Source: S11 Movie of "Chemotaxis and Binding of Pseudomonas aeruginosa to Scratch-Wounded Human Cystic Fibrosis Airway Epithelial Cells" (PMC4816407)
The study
The authors grow human cystic fibrosis airway epithelial cells (CFBE41o-) as confluent monolayers on coverglasses, add Pseudomonas aeruginosa, scratch the monolayer with a needle in the field of view, and use live confocal imaging to follow the bacteria. They test how bacterial genes, and the composition of the bath, bear on what the bacteria do.

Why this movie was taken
It is the condition with a high concentration of mixed amino acids (1% w/v tryptone) in the Ringer bath. The bacteria are strain PAO1 expressing GFP, about 2 per epithelial cell. The epithelial cells are loaded with BCECF so they can be seen. Both labels are green; the movie is a single greyscale panel, in which epithelial cells are large and bacteria are tiny specks. 20x objective, focused about 2-5 µm above the monolayer. Methods give one image every 20 s; the 60 frames would then cover about 20 min, with the scratch about 2 min in. No clock or scale bar is visible in the first and last frames.

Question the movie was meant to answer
With amino acids in the bath, how are the bacteria distributed and how do they move, before and after the scratch, near the wound and away from it?

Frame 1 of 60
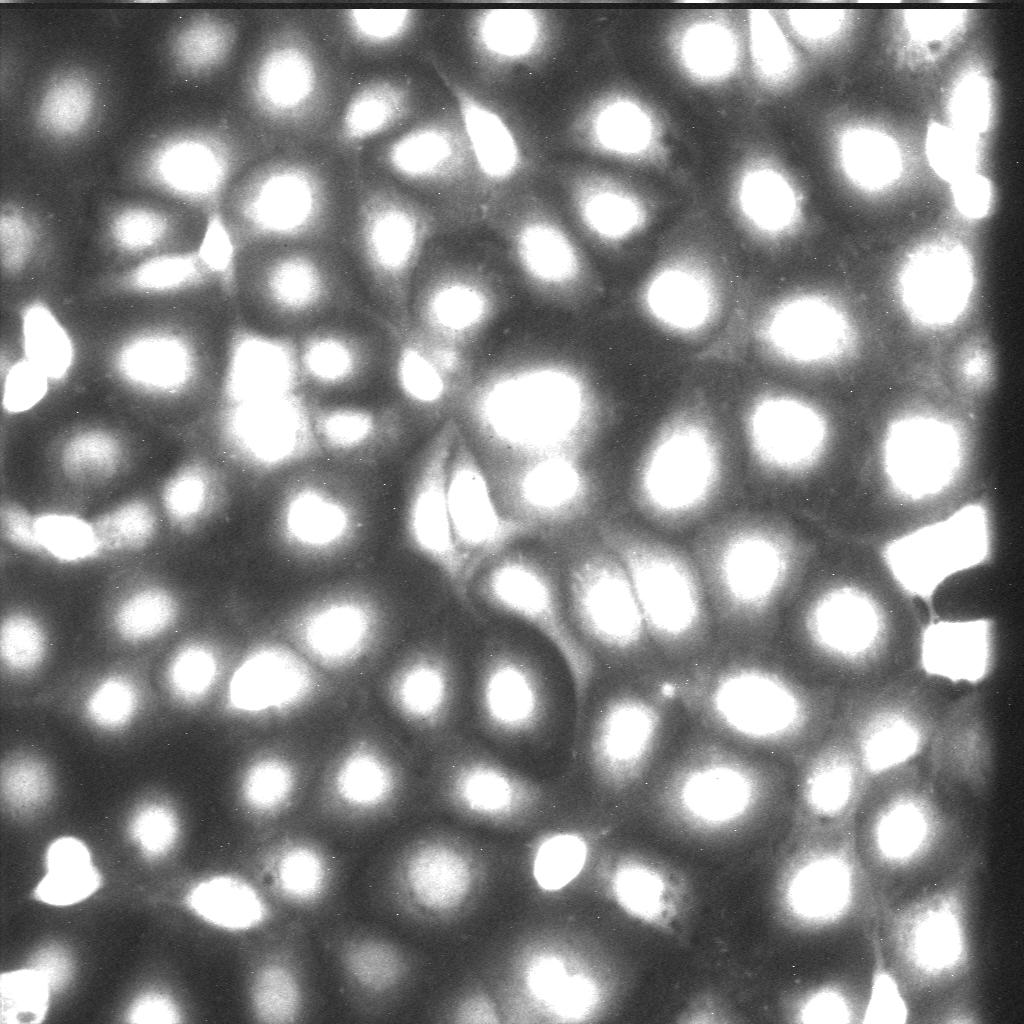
The CFBE41o- monolayer is still an unwounded barrier. Its cells have trapped BCECF, which living cells retain only while their membranes are intact. The dye signal peaks over the thick, domed cell centres and fades across the thin margins, partly because focus lies just above the sheet. A few compact or angular cells are especially bright, probably because they are taller, rounding up or heavily loaded. Apart from a small dark gap between two such cells at one edge, the sheet looks continuous.

*P. aeruginosa* PAO1 shares the bath. It is known from other work to swim with a single polar flagellum and to steer toward amino acids using chemoreceptors such as PctA, PctB and PctC. Scratched cells should spill amino acids and other solutes, making a local gradient that could draw bacteria in. Here, 1% tryptone already surrounds the bacteria with amino acids, so it may occupy those receptors or swamp the gradient. The scratch will test whether they still gather at damaged cells.

For now, the GFP-expressing bacteria are at most faint, scattered specks between and over the cells, with no obvious clustering on any cell. Some specks may be detector noise, and one frame cannot separate swimmers from attached bacteria.

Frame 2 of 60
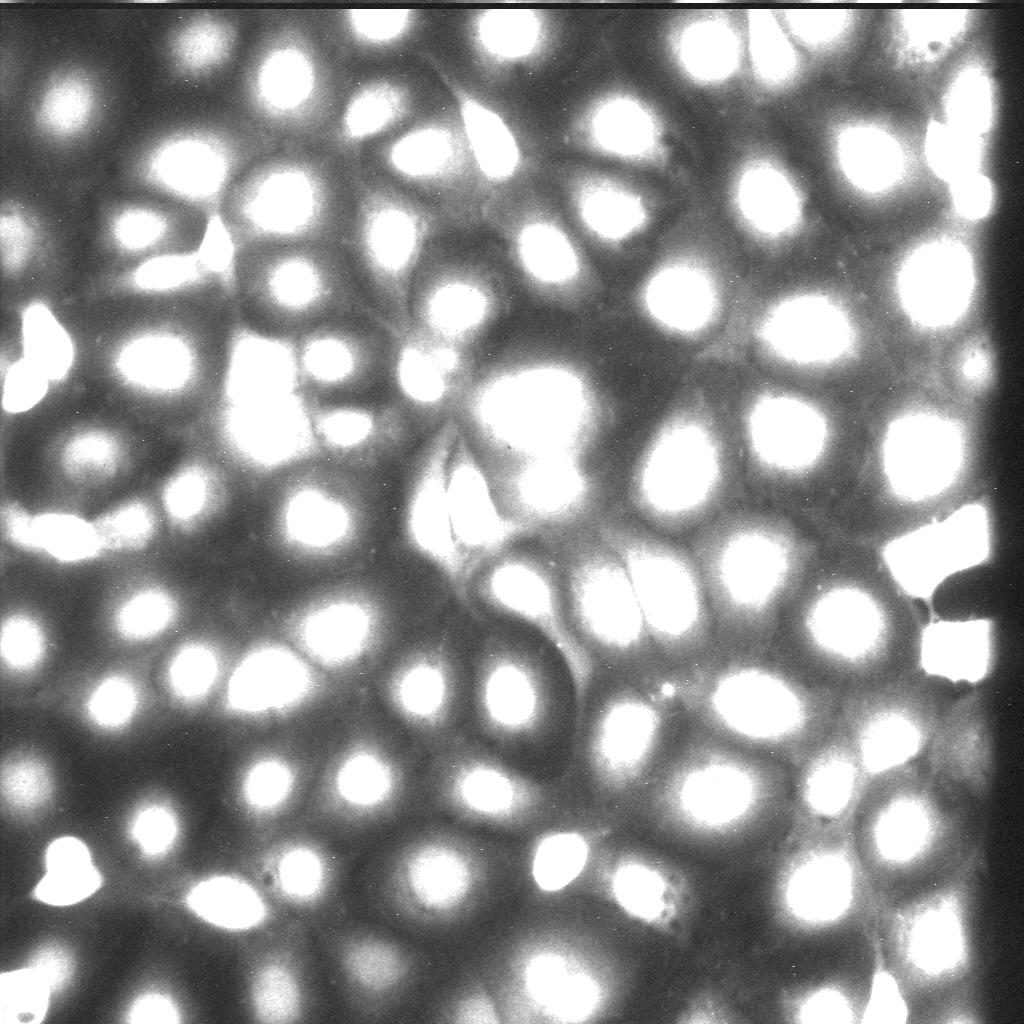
The monolayer remains intact and unwounded. Over roughly 20 s, every epithelial cell keeps its place, outline and BCECF, and the small gap between the two angular cells neither widens nor closes. The dye signal is slightly stronger and broader over many cells at once. A small focus change probably explains this, so it should not be read as a change in cell pH or volume.

The sharpest pinpoints recur at the same places in both images, whichever cell they overlie, so most are fixed detector defects and not bacteria. The fainter, softer specks are the candidates for PAO1: most are not in the same place 20 s later, and none build up around any cell. That would fit bacteria swimming through the thin focal layer. In other work PAO1 swims at tens of µm per second, so a swimmer could leave the field between images. One brighter spot between cells stays put; it could be a dye-filled cell fragment or attached bacteria. So far, the bacteria show no visible preference for any part of the uninjured epithelium.

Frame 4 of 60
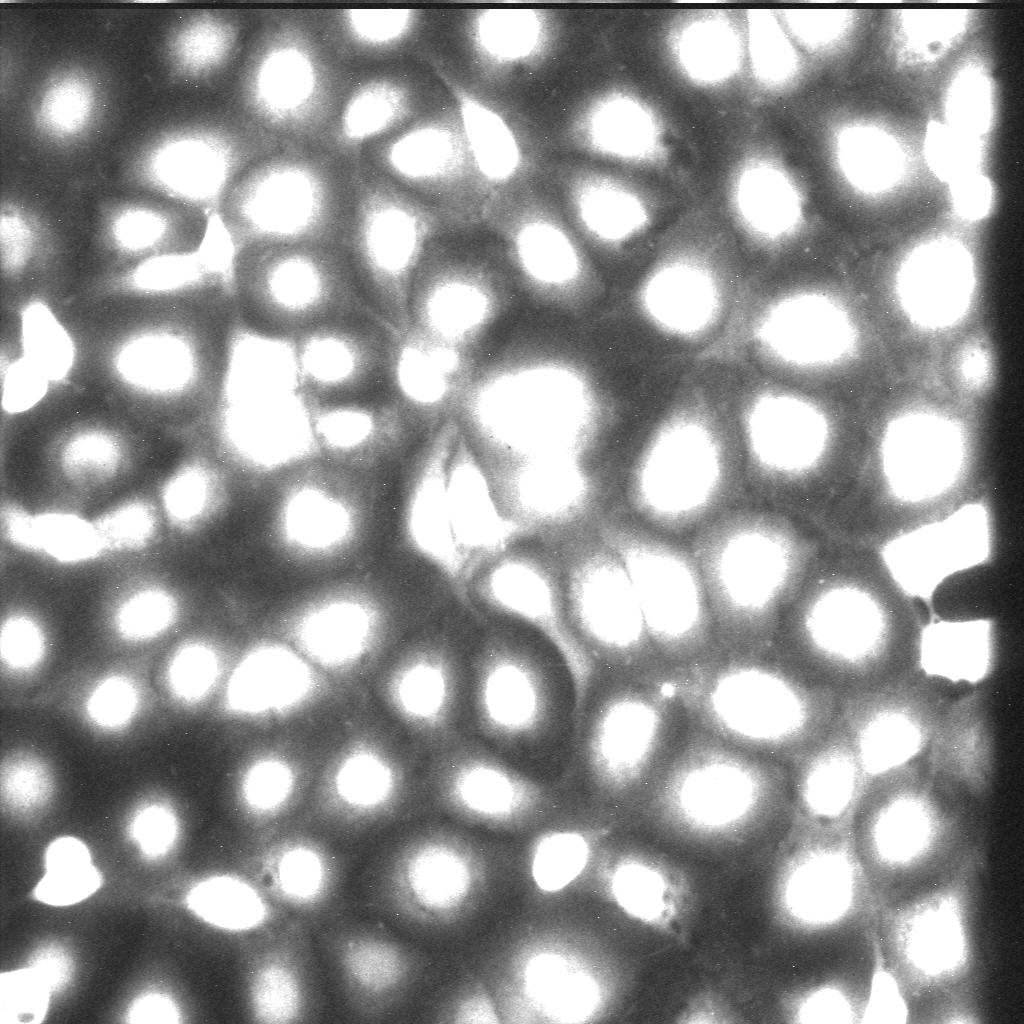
The monolayer is still an unwounded barrier about a minute into the recording. The epithelial cells hold their positions, borders and BCECF, and the gap between the two angular cells is unchanged, so there is no sign yet of damaged cells leaking their contents.

The bacteria are a little easier to pick out. Some specks are soft-edged and wider than one pixel, as out-of-focus PAO1 would be, whereas the sharp single-pixel dots are probably detector noise. Most of the soft specks change place from image to image. A few appear along the margin of one cell near the gap and are gone 20 s later, which fits swimmers crossing the focal layer. Beside the same cell, one speck stays within a few micrometres or so across all three images, perhaps a loosely attached bacterium, though successive visitors cannot be excluded. The bacteria remain sparse and scattered, with no build-up on any intact cell, which sets the baseline for the scratch.

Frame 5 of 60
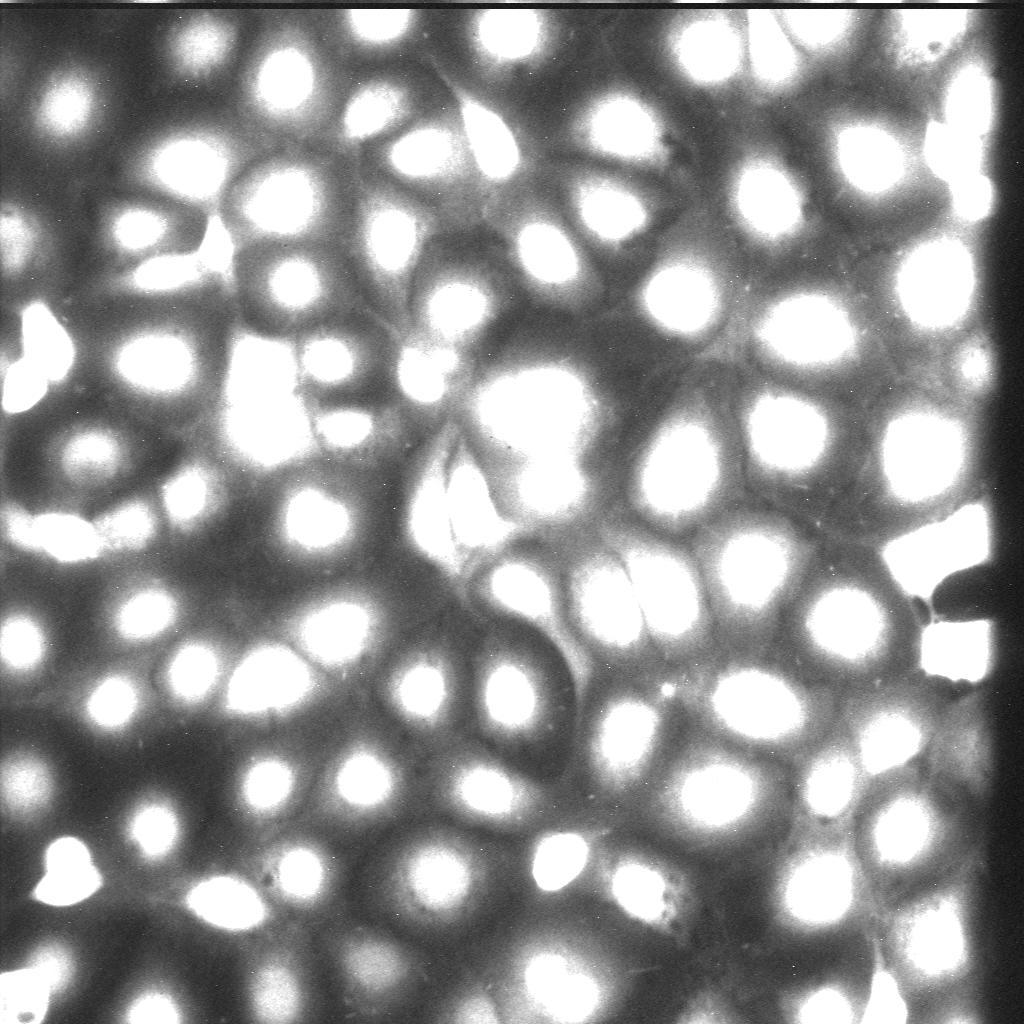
The wound has not yet been made, and the epithelium remains a closed, living barrier. Every cell keeps its position, border and BCECF, and the gap between the two angular cells is unchanged. The thin cell margins look slightly brighter in places, a change small enough to be a focus drift.

The bacteria give a little more evidence of swimming. Several faint, short streaks now lie over the thin margins between cell centres, at places that were empty 20 s earlier. Each is longer than a noise pixel, so they are probably PAO1 cells caught in the focal layer, their outlines perhaps stretched by swimming during the scan. They are scattered and do not all point the same way or toward any one cell. That fits undirected swimming in a bath where tryptone is uniform, although a single interval cannot reveal their tracks.

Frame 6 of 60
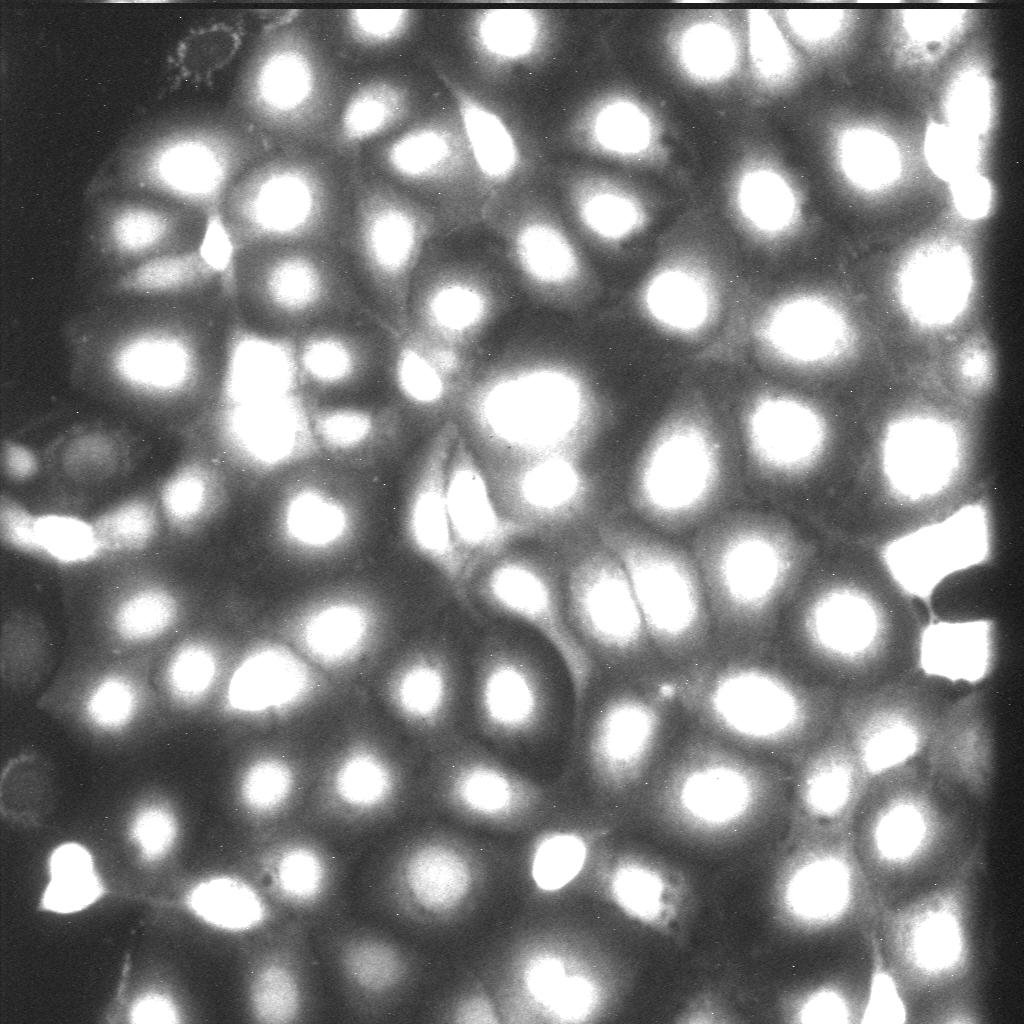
The scratch has now opened the epithelium along the side opposite the gap between the angular cells. Within one interval, the needle tore away or ruptured a strip of cells, including a very bright pair, and left a dark, nearly dye-free wound with a ragged border. Several cells survive only as ghosts: their BCECF has nearly vanished, leaving a dim round body, probably a nucleus, ringed by granules that are probably perinuclear organelles or debris. Ruptured membranes would let the small dye escape within seconds, and amino acids and ATP should leak the same way. One elongated cell at the margin has dimmed without disappearing, perhaps from a partial leak, though slight dimming elsewhere suggests focus also shifted.

Most cells bordering the wound keep their dye and shape, so damage is local. The bacteria remain sparse specks, with no clear gathering at the wound yet, but it is at most about 20 s old. Bacteria among the granules around the ghosts cannot be excluded.

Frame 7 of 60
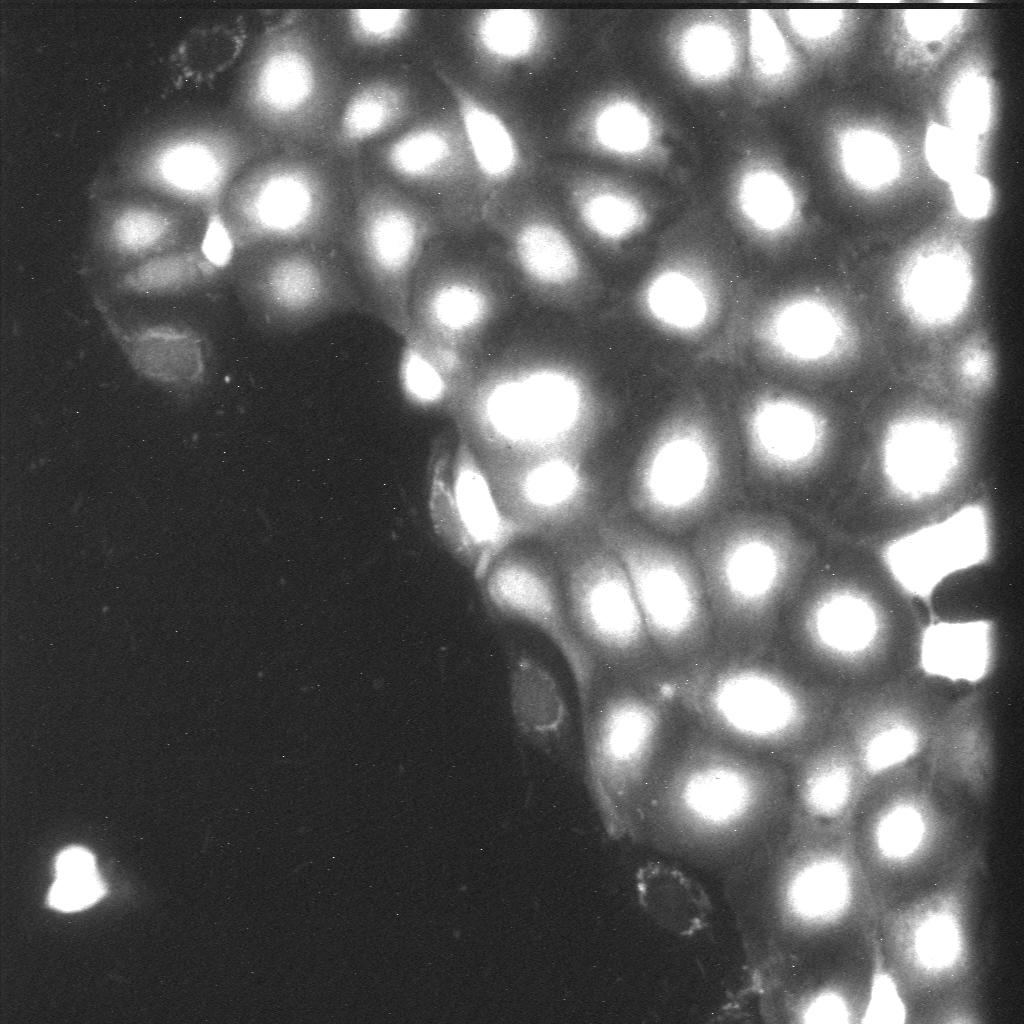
The wound has grown abruptly: a broad sheet of epithelial cells is gone within one interval, far too fast for retraction, so the needle probably made a second pass or dragged the loosened sheet away. The damage is no longer the narrow strip of the last note. A dye-filled pair remains stranded in the bare area, its membranes evidently intact. At the new edge, several cells that were bright 20 s ago have become ghosts: one in the upper lobe, one beside a still-bright spindle cell, and others further along. A few neighbours have only dimmed, probably through partial leakage or a height change. These cells should be releasing amino acids and ATP now.

Against the cell-free background, bacteria appear as sparse soft dots and short streaks in varied orientations, as expected of PAO1 swimming. They show no clear gathering at the ghosts. The granular ring of an older ghost largely persists, favouring organelles over swimmers, although attached bacteria remain possible.

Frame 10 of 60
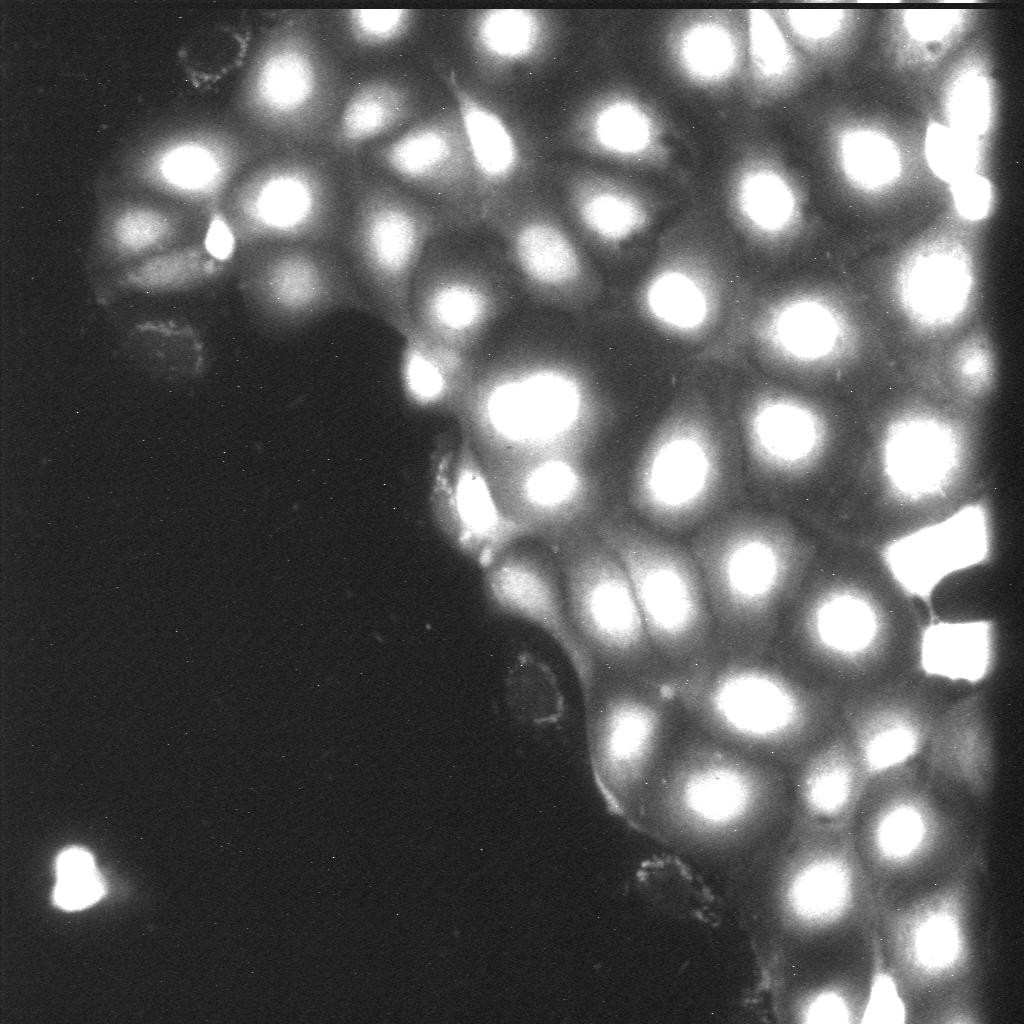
The wound has stopped growing, and the killed cells are emptying, quickly at first and then slowly. The ghosts in the upper lobe and beside the edge lose about half of their remaining haze in the first 20 s and only a little more over the next 40 s, while even modestly loaded intact neighbours hold their BCECF, so bleaching cannot explain it. After the fast loss of cytosolic dye, this slower phase is probably residual dye draining from the nucleus. The granular rings mostly stay in place as the haze fades, which favours organelles over bacteria.

The surviving border cells are mostly still, but a thin strand beside the upper ghost disappears, and a smoother, brighter rim forms along the lower margin. Both would fit tension pulling in loose edges, though a slight focus change could contribute.

Fewer specks and streaks cross the bare area: detectable ones fall from about 60 per image just after the tear to about 34, perhaps because the needle had stirred bacteria and debris into the focal plane. Those left change place between images. Several specks lie just below the upper ghost in one image and are gone 20 s later: brief visits rather than gathering. At 80 s the absence of a cluster says little yet. In the study's tryptone-free Ringer movies, gathering at wounds became obvious after about one and a half minutes in one and several minutes in another.

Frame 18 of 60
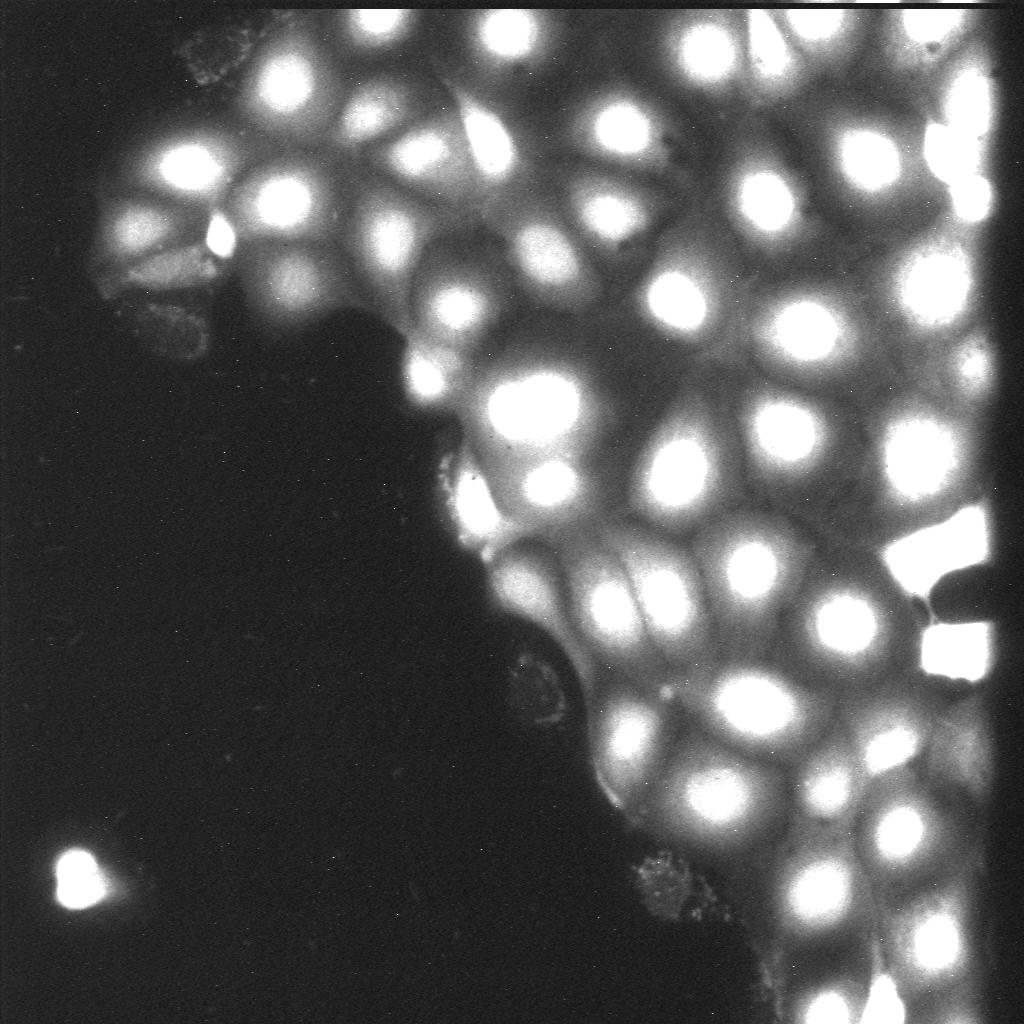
The wound has stabilised without starting to close: about four minutes after the first damage, the surviving border cells keep most of their BCECF and have not advanced. The ghosts are still remodelling. The upper ghost becomes rounder and shifts slightly toward the lobe, and the one beside the spindle cell narrows, probably as leftover cytoskeleton and attachments contract. The lowest ghost breaks the earlier pattern of emptying: its dark centre gradually fills with granular haze, perhaps a condensing or rising nucleus. A focus shift or bacteria lying there cannot be ruled out.

PAO1 still do not gather at the ghosts; soft dots and streaks remain sparse and change place across the bare area. One speck over an intact cell near the edge moves less than a cell width in about two minutes, then is no longer clear. That is far slower than swimming and suggests a surface-attached bacterium, or drifting debris. The lack of gathering now outlasts the early dye loss, fitting masking by tryptone but not proving it.

